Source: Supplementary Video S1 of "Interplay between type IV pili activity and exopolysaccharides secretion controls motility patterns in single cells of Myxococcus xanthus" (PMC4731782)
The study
The authors film isolated M. xanthus cells on polystyrene under 1% methylcellulose, where movement is driven by type IV pili, and compare wild type (DK1622), an EPS-deficient strain (SW504, ΔdifA) and an EPS-overproducing strain (DK3088, stk).

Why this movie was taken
It appears to be one of the videos behind the manually tracked representative cells, one per strain. The caption does not name the strain; wild-type DK1622 is likely from the file order, but this is unsure. Single panel, transmitted light through an inverted microscope (×40 or ×60); cells are dark rods with no fluorescent label. The green and blue dots are overlaid tracking marks, apparently on the two poles of the one followed cell. Images were taken every 10 s for 30 min (181 frames). No clock or scale bar is visible in the supplied frames.

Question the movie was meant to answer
How does an isolated cell move over the surface during 30 min, in speed, path and orientation of its body?

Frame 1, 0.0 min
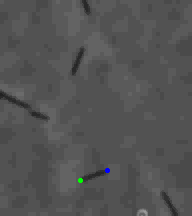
The followed cell is a Myxococcus xanthus rod, normally several micrometres long, lying flat on polystyrene under viscous methylcellulose, where the authors find that type IV pili drive movement. In other work, these pili assemble mainly at the leading pole: PilB powers extension, the tip attaches, and PilT powers retraction, pulling the body forward. The MglA–MglB polarity system, under Frz control, can swap the poles, so a cell reverses without turning around (PMC3441718). EPS can anchor pili and trigger retraction, but on this plastic it is not essential: pilin binds polystyrene directly, and EPS-deficient cells still move as single cells (PMC3016331). EPS may also glue the body down. Comparing wild-type, EPS-deficient and EPS-overproducing cells tests that balance; this cell is probably wild type, though the strain is not stated.

At the start, the cell is straight and touches no neighbour, so movement from here should reflect its own pili and adhesion rather than group contact. Its two marked poles both lie in the image plane, suggesting it is attached along much of its length rather than standing on one pole. Other rods lie at various angles, two nearly end to end, perhaps touching or recently divided. A bright ring at the edge of the field could be a cell standing on one pole and seen end-on, or debris. Neither pili nor EPS is visible without a label, and one frame cannot show which pole leads or whether the cell is moving.

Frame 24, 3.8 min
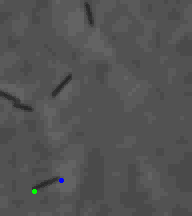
The followed cell has reversed: it glides one way along its long axis, then backs up without turning around. The pole marked green leads for about 2.5 min, carrying the cell roughly 2.3 body lengths, or nearly one per minute. From about 2.8 min the blue-marked pole leads, and the cell has regained about 0.7 length by 3.8 min, more slowly on average. Its neighbours move in other directions against a steady background, so this is not drift.

An Mgl polarity switch, shifting pilus activity to the old rear, would explain this, though neither pili nor Mgl proteins are visible. The body stays straight but swings by up to about 20°, probably as pilus anchors pull off-axis while adhesion lets the rear pivot. No neighbour touches this cell, so contact is not needed for its reversal.

The nearly end-to-end pair also goes out and back, but their overlap changes, arguing against rigid attachment as undivided sisters. The ring-like body at the edge stays in place until 2.8 min, appears as a dark stub at 3.0 min and is then gone. A cell standing on one pole, tipping over and moving off would do this; inert debris would not.

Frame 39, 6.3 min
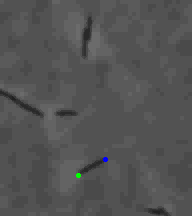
The followed cell keeps its new polarity: the blue-marked pole leads throughout, with no further reversal visible. The cell advances about 1.6 body lengths in 2.5 min, bringing the return run to roughly 2.3 lengths, about as far as it first travelled out. Progress is uneven. The cell slows around 4.5 min, moves at nearly one length per minute between 4.7 and 5.5 min, then creeps by 6.3 min. Such changes of pace fit pili that attach, retract and release in turn, pulling against a body whose adhesion also varies; which one limits speed cannot be seen here. The body stays straight and swings back and forth by about 15° around its line of travel, so the rear largely follows the leading pole.

The formerly paired rods now have a clear gap between them, confirming that they are separate cells. Near the top, one rod backs away, returns and meets another end to end before they overlap, while the followed cell remains contact-free.

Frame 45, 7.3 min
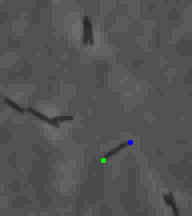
The followed cell recovers from its creep and keeps the same polarity, with the blue-marked pole still leading. It advances about one more body length in a minute, so the return run now exceeds its outward run. About half of this advance comes in the last 20 s.

The burst starts around 7.0 min, after the body has slowly swung about 8° one way. Within 10 s the leading pole jumps mostly sideways by about 0.3 body length, the rear slides forward, and the body swings back about 12°. Forward travel then continues. Such a jerk suggests an abrupt change in the balance of pulling, perhaps an off-axis pilus taking up load or another anchor letting go. In *Pseudomonas*, pilus release causes comparable "slingshot" moves, but 10 s sampling cannot tell these causes apart.

The upper two cells slide from a staggered overlap to lie side by side, and the short rod meets its neighbour again. The followed cell still touches none, so its burst needs no contact.

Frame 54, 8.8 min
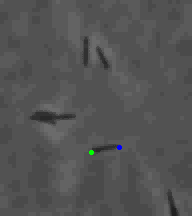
The followed cell has reversed a second time. The blue-marked pole still leads until about 7.7 min, gaining roughly 0.4 body length, and by 7.8 min the cell is backing up with the green-marked pole ahead. The blue-marked pole thus led for about 4 to 5 min, ending in another apparent polarity switch without contact.

The new run starts slowly, then jumps between 8.0 and 8.3 min. The leading pole swerves about half a length sideways while the rear slides mainly along the old axis, turning the body about 27°. This is what an off-axis pull at the new front should do, probably from pili engaging there, though sudden release of adhesion could contribute. The cell then nearly stalls but keeps its new heading, so reversal plus swerving redirects its path.

The upper pair splay apart and separate, whereas the leftmost rod slides onto its neighbours and three cells now overlap, perhaps helped by pili binding neighbours' EPS. Contact is therefore reversible.

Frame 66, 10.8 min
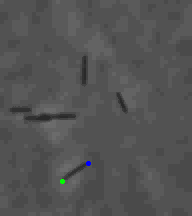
The followed cell keeps its polarity, with the green-marked pole leading overall, as it advances about 1.3 body lengths and turns roughly another 25°. It does not advance steadily: by 9.2 min it has slipped back about 0.15 length as its front swings aside, then it gains nearly half a length by 9.5 min. This recoil is too small and brief to call a polarity switch; probably a pilus anchor let go.

From 9.5 to 10.2 min the cell looks about 20% shorter because its rear catches up with its front. By 10.8 min it regains full length as the leading pole shoots forward and the rear barely moves. A rigid rod should not contract, so one end probably tilted off the surface, then lay down again; imprecise marking could add to this. Adhesion along the body would therefore be loose enough to pivot.

One rod peels out of the three-cell overlap and the other two become more staggered, again showing reversible contact. The short upper rod glides about two lengths, then stalls near 10.5 min.

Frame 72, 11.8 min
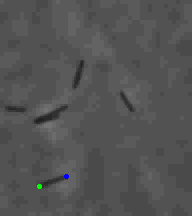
The followed cell settles into a steadier run with the same polarity. The green-marked pole leads and the body advances about 0.8 length in a minute, with no reversal or recoil. The leading pole travels on a shallower line than the body axis, so the cell turns about 15°, mostly by 11.2 min, as its rear falls in behind. That is how a rod towed from its front should align, probably by pili pulling ahead while adhesion drags on the body.

The rear advances fairly evenly, but the front slows near 11.3 min and stops in the last 10 s, perhaps between pilus pulls. Apparent length again drops as the rear catches up, but the end marks vary enough to make the earlier tilting explanation less certain.

The overlapping pair slide further together and turn by roughly 25° as a unit, so their contact transmits force while still allowing sliding; the rod beside them withdraws. The upper rod barely moves until its abrupt final swing, whereas the followed cell remains contact-free.

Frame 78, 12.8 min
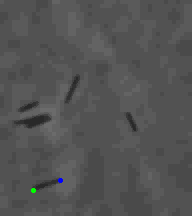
The followed cell advances, stalls, then starts to back up, but whether this is a third reversal is not yet clear. With the green-marked pole leading, it gains nearly half a body length by 12.3 min as the front swerves and turns the body about 10°. It then slips back about 0.2 length, mostly in the last 10 s, while the body swings back to nearly its earlier heading.

Recoil after a pilus anchor lets go could undo both the advance and the turn, much like the slip near 9.2 min. However, both poles move backward in the final step, so pulling could also have begun at the blue-marked pole. Sustained travel that way would favour a polarity switch.

The overlapping pair splay at one end, cross and lie together again, so their contact acts as a loose, sliding hinge rather than a fixed bond. The left rod slides alongside them without clear overlap, while the right-hand rod glides about one length alone.

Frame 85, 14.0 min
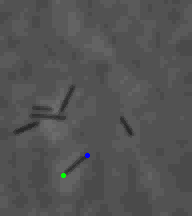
The followed cell has reversed a third time: the backward step that began just before 12.8 min becomes sustained travel with the blue-marked pole ahead. This favours a polarity switch over recoil from a released pilus, which should have died out. The green-marked pole had led for nearly 5 min, similar to the previous blue-led run.

This run starts without the hesitation of the last reversal. The cell covers about 1.2 body lengths at a fairly steady one per minute, slowing only in the last 10 s. It also turns about 20° in the same sense throughout, because the leading pole takes a steeper line and the rear follows more shallowly. Pili pulling persistently to one side of the new front would probably do this. The cell therefore does not retrace its path.

Elsewhere, the overlapping pair separate side by side by 13.3 min, then briefly touch again. The longer rod then slides away until it meets the upper rod's end, while the followed cell has reversed without contact.

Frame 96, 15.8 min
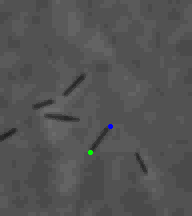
The followed cell keeps the polarity set by its third reversal, and the blue-marked pole has now led for about 3 min. This sustained run further supports a polarity switch over brief recoil. The cell gains about 1.2 body lengths, but more slowly than just after reversing and in bursts: it creeps until 14.3 min, advances about 0.3 length by 14.7 min, pauses for about 10 s, gains another half length by 15.5 min, then jumps about 0.3 length in 10 s and stops. Such pacing suits pulling by few pili at a time, although adhesion may also set the pauses. The body turns only about 12° net, rocking back more than once, so travel lies close to its long axis.

The right-hand rod briefly rears up. At 14.2 min its visible body drops to about half its length, with a pale rim, and 10 s later it is full length again. It swings roughly 55° one way and most of the way back within 40 s while moving about two lengths, then nearly stalls. Most of its body probably lifted off, leaving one end to pivot, so loose adhesion is not confined to crowded cells. The upper rod shifts its contact from the longer rod to the short rod's end, then pulls free by 15.8 min.

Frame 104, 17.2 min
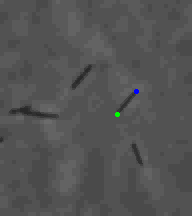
The followed cell keeps the polarity of its third reversal: the blue-marked pole has now led for over 4 min, close to its two preceding runs. It advances about 1.4 body lengths in 1.3 min, faster than the previous run segment but still stop-and-go. It creeps until 16.0 min, gains about 0.6 length by 16.3 min, slows, surges again between 16.7 and 17.0 min, then nearly stalls.

The first surge runs almost along the body axis. In the second, both poles also shift sideways while the body turns only about 5°, so the rear did not simply follow the front. Probably an off-axis pull coincided with weak adhesion along the whole body. The cell also looks about 15% shorter just then and partly recovers, which fits an end tilting, though end-marking error could explain it.

The longer left rod meets the short rod and overlaps its end; both then move the same way, probably in loose contact. The followed cell remains contact-free.

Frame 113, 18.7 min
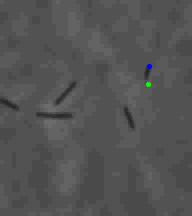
The followed cell now appears to rear up on its leading pole. With the blue-marked pole still ahead, it surges about 0.6 body length between 17.3 and 17.7 min. The front then creeps only about 0.3 length by 18.7 min, while the rear draws in by about 0.8. The marked ends close to roughly 60% of their earlier spacing, and the rear fades before the visible body becomes a short, dark stub that no longer reaches the green mark. A rigid rod cannot shrink so fast, so its rear has probably lifted out of focus, leaving the front attached. This greatly strengthens the tilting explanation, and the apparent turn of roughly 30°, most of it in the last 10 s, partly reflects that tilt.

Pilus retraction at an anchored front could lever the body up where adhesion is weak. If EPS helps hold cells flat, scarce EPS would favour this, but one tilt cannot identify the strain.

The overlapping left rods have parted in opposite directions; the followed cell lifts without contact.

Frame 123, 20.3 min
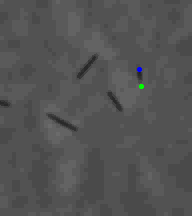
The followed cell stays reared up for the whole interval and nearly stops travelling. Its marked poles close further, to just under half their earlier spacing by 19.5 min, then reopen to about 60%. If the rod is rigid, its tilt would steepen to roughly 60° and then ease slightly. Neighbours stay dark and full-length, so this is tilting by one cell, not a focus change.

The visible stub remains at the blue-marked pole, which is therefore probably still the attached end. Yet that pole slips back as the spacing closes, so it is not a fixed anchor. Overall the cell shifts only about 0.3 length, mostly sideways, swinging about 20° and partly back. Its pili may still be tugging, but with little body contact the pull probably pivots the cell instead of towing it. Polarity cannot be read from this shuffle.

The flat cells remain motile: the upper rod sits still until 19.2 min, then jumps ahead, and the longest pivots nearly 30° about one end in the last 20 s.

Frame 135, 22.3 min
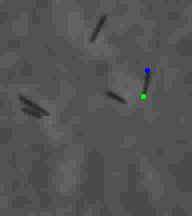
The followed cell comes back down onto the surface after about four minutes reared up. Its body remains a short, dark stub through 22.2 min, still at the blue-marked pole. By 22.3 min it reappears as a longer, thinner rod reaching the green-marked pole, with nearly 90% of its flat spacing restored. The marks had begun separating earlier, but unevenly, so descent was probably halting before this final drop.

While tilted, the cell mostly pivots: its projected axis swings about 35° one way by 21.3 min, then roughly 20° back as it flattens. The blue-marked pole shifts only about 0.3 length, mainly sideways, supporting loose attachment there. Renewed surface contact, perhaps through EPS or a pilus pull, could bring the raised end down. Tilting is thus reversible, but polarity remains unclear without sustained travel.

The short right-hand rod slides and pivots nearly 30°, coming to within about half a body length of the followed cell around 21.7 min. The bodies do not touch, but pili normally reach several micrometres, so an unseen pilus link between the two cells cannot be ruled out. The upper rod glides over one length, and the two left rods meet and slide side by side.

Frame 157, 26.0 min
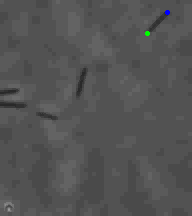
The followed cell rears up again almost at once, so its descent at 22.3 min was only a brief touchdown. From 22.7 min the green-marked rear draws up to the front, and by 23.2 min the marks nearly coincide, at about a fifth of full length: the cell stands almost upright, roughly 80° if it is rigid. A bright halo at the green mark fits a defocused raised end. It comes down quickly, near full length again by 23.8 min. Within that drop, between 23.5 and 23.7 min, both poles jump sideways, carrying the body about half a length some 60° off its axis while turning it only about 6°, as loose adhesion would allow.

From 24.2 min it runs at about one length per minute with the blue-marked pole ahead, so its polarity probably outlasted the rearing. Its front leaves the field at about 25.0 to 25.3 min; when it returns, the cell is backing up, by about half a length by 26.0 min. A fourth reversal or anchor recoil are both possible, and contact at the hidden pole cannot be excluded.

Other cells tilt too. The right-hand rod crosses to the left group, shrinks to a haloed stub near 25 min and lies flat by 25.7 min, and a ring-like body appears near the edge, probably a cell seen end-on.

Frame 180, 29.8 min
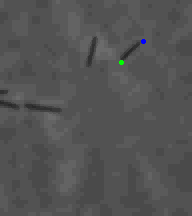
The followed cell has completed a fourth reversal: the backing up that began near 25.3 min becomes sustained travel with the green-marked pole ahead, favouring another Mgl polarity switch over anchor recoil. The cell gains about 1.2 body lengths net, but unevenly. By 27.0 min its front has advanced about half a length while the body turns nearly 30°; both poles then slip back about 0.3 length by 27.3 min, and the total turn reaches about 45°. The front then swerves back and leads a run of about one length until 29.2 min, after which the cell nearly stalls.

During that swerve the body bows slightly, its front half steeper than its rear, as if pili pull the front sideways while adhesion and viscous drag hold the rear. The cell is therefore somewhat flexible, so earlier tilt angles assuming a rigid rod are only approximate.

The ring-like body turns into a short, haloed stub at 26.2 min and an ordinary rod by 26.5 min, strong support for an upright cell lying down. The longest left rod slides along the short one and passes it. The followed cell stays clear of the upper rod by at least about 0.8 length. Its first three reversals occurred without touching a neighbour; the fourth began while its front was out of view.

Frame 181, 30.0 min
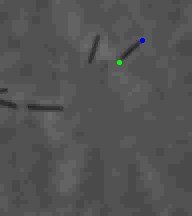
The followed cell ends the recording nearly stalled: its body lies flat and holds its heading, and its poles shift by only about 0.05 length, within marking error. This extends the pause that began near 29.2 min. The stall could mean that few pili are pulling or that adhesion is holding the body, and it gives no sign of a fifth reversal. Its neighbours are still active, as the upper rod slides slightly and the longest left rod pivots about 5° while its gap from the next cell widens, so the pause belongs to this cell.

Over 30 min, this cell moved in bursts of up to about one length per minute, with jumps of up to half a length in 10 s. It reversed four times, three of them in full view without contact, turned by off-axis swerves and twice reared up, the second time almost upright. Intermittent pulling at switchable poles on a loosely adhering body would explain this. EPS probably tunes that adhesion, but this movie alone cannot identify the strain or show EPS's role.

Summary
A *Myxococcus xanthus* cell is known to pull itself by extending, attaching and retracting type IV pili, mainly at one pole. EPS can anchor pili and may stick the body down, but on polystyrene pili can also grip the plastic itself (PMC3016331). Mgl proteins can swap the active pole. Neither pili, EPS nor Mgl was visible here.

The followed cell first travelled with the green-marked pole ahead, then backed up without turning around from about 2.8 min. It reversed again near 7.7, 12.5 and 25.3 min. The first three reversals happened without visible cell contact; at the fourth its front was briefly outside the field. Its runs were jerky: bursts of about one body length per minute, pauses, brief recoils and sideways swerves that swung the body. This fits a few pili pulling intermittently against changing adhesion. From about 18 to 22 min the cell reared up on its blue-marked pole, touched down at 22.3 min, stood almost upright at 23.2 min and lay flat by about 23.8 min. It then travelled, reversed and nearly stalled from 29.2 min. Neighbours moved independently, meeting and separating, and at least two others tilted or stood on end (14.2, 25 and 26 min).

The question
The movie answers this partly. Path and orientation are clear: the cell took a winding, back-and-forth path and ended about 4 to 4.5 body lengths from its start, far less than it travelled (0.0 and 30.0 min). Flat runs mostly followed the body axis, but swerves turned the body (8.8 to 14.0 min), and rearing projected it as a short stub (20.3 min), so marked-pole positions then mix tilt with travel. Speed ranged from near zero to about one length per minute on average in runs, with jumps of up to half a length in 10 s. Without a visible scale bar it has no absolute units. Among three followed cells from the paper's movies, this one lies between a slow cell that stayed flat and a faster one that tilted more. That order fits wild type, since EPS-deficient cells outpace wild type in this medium (PMC3016331), but none of the strains is stated. One cell cannot show the effect of EPS, and pilus driving is inferred.

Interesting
First, the first four reversals were unevenly spaced: two gaps of about 5 min, then one of nearly 13 min that spanned the rearing. Surface contact might influence polarity switching, or the switch may be irregular. This is a weak guess from one cell. Tracking fluorescent MglA or MglB in many cells, including Frz mutants, would test it.

Second, the blue-marked pole led before rearing and again afterwards. Polarity probably survives detachment of most of the body, although a hidden double switch is possible. I am confident of the tilting, because a ring-like neighbour passed through a haloed stub to become an ordinary rod in 30 s (26.0 to 26.5 min), and less sure of the polarity. Side-view or three-dimensional imaging with labelled polarity proteins would test both.

Third, the cell jerked sideways near 7.0 min and slid half a length off-axis between 23.5 and 23.7 min. Sudden pilus release or weak adhesion could explain this; the motion is clear, its cause is not. Millisecond imaging with labelled pili, compared with *pilT* and EPS mutants, could separate them.

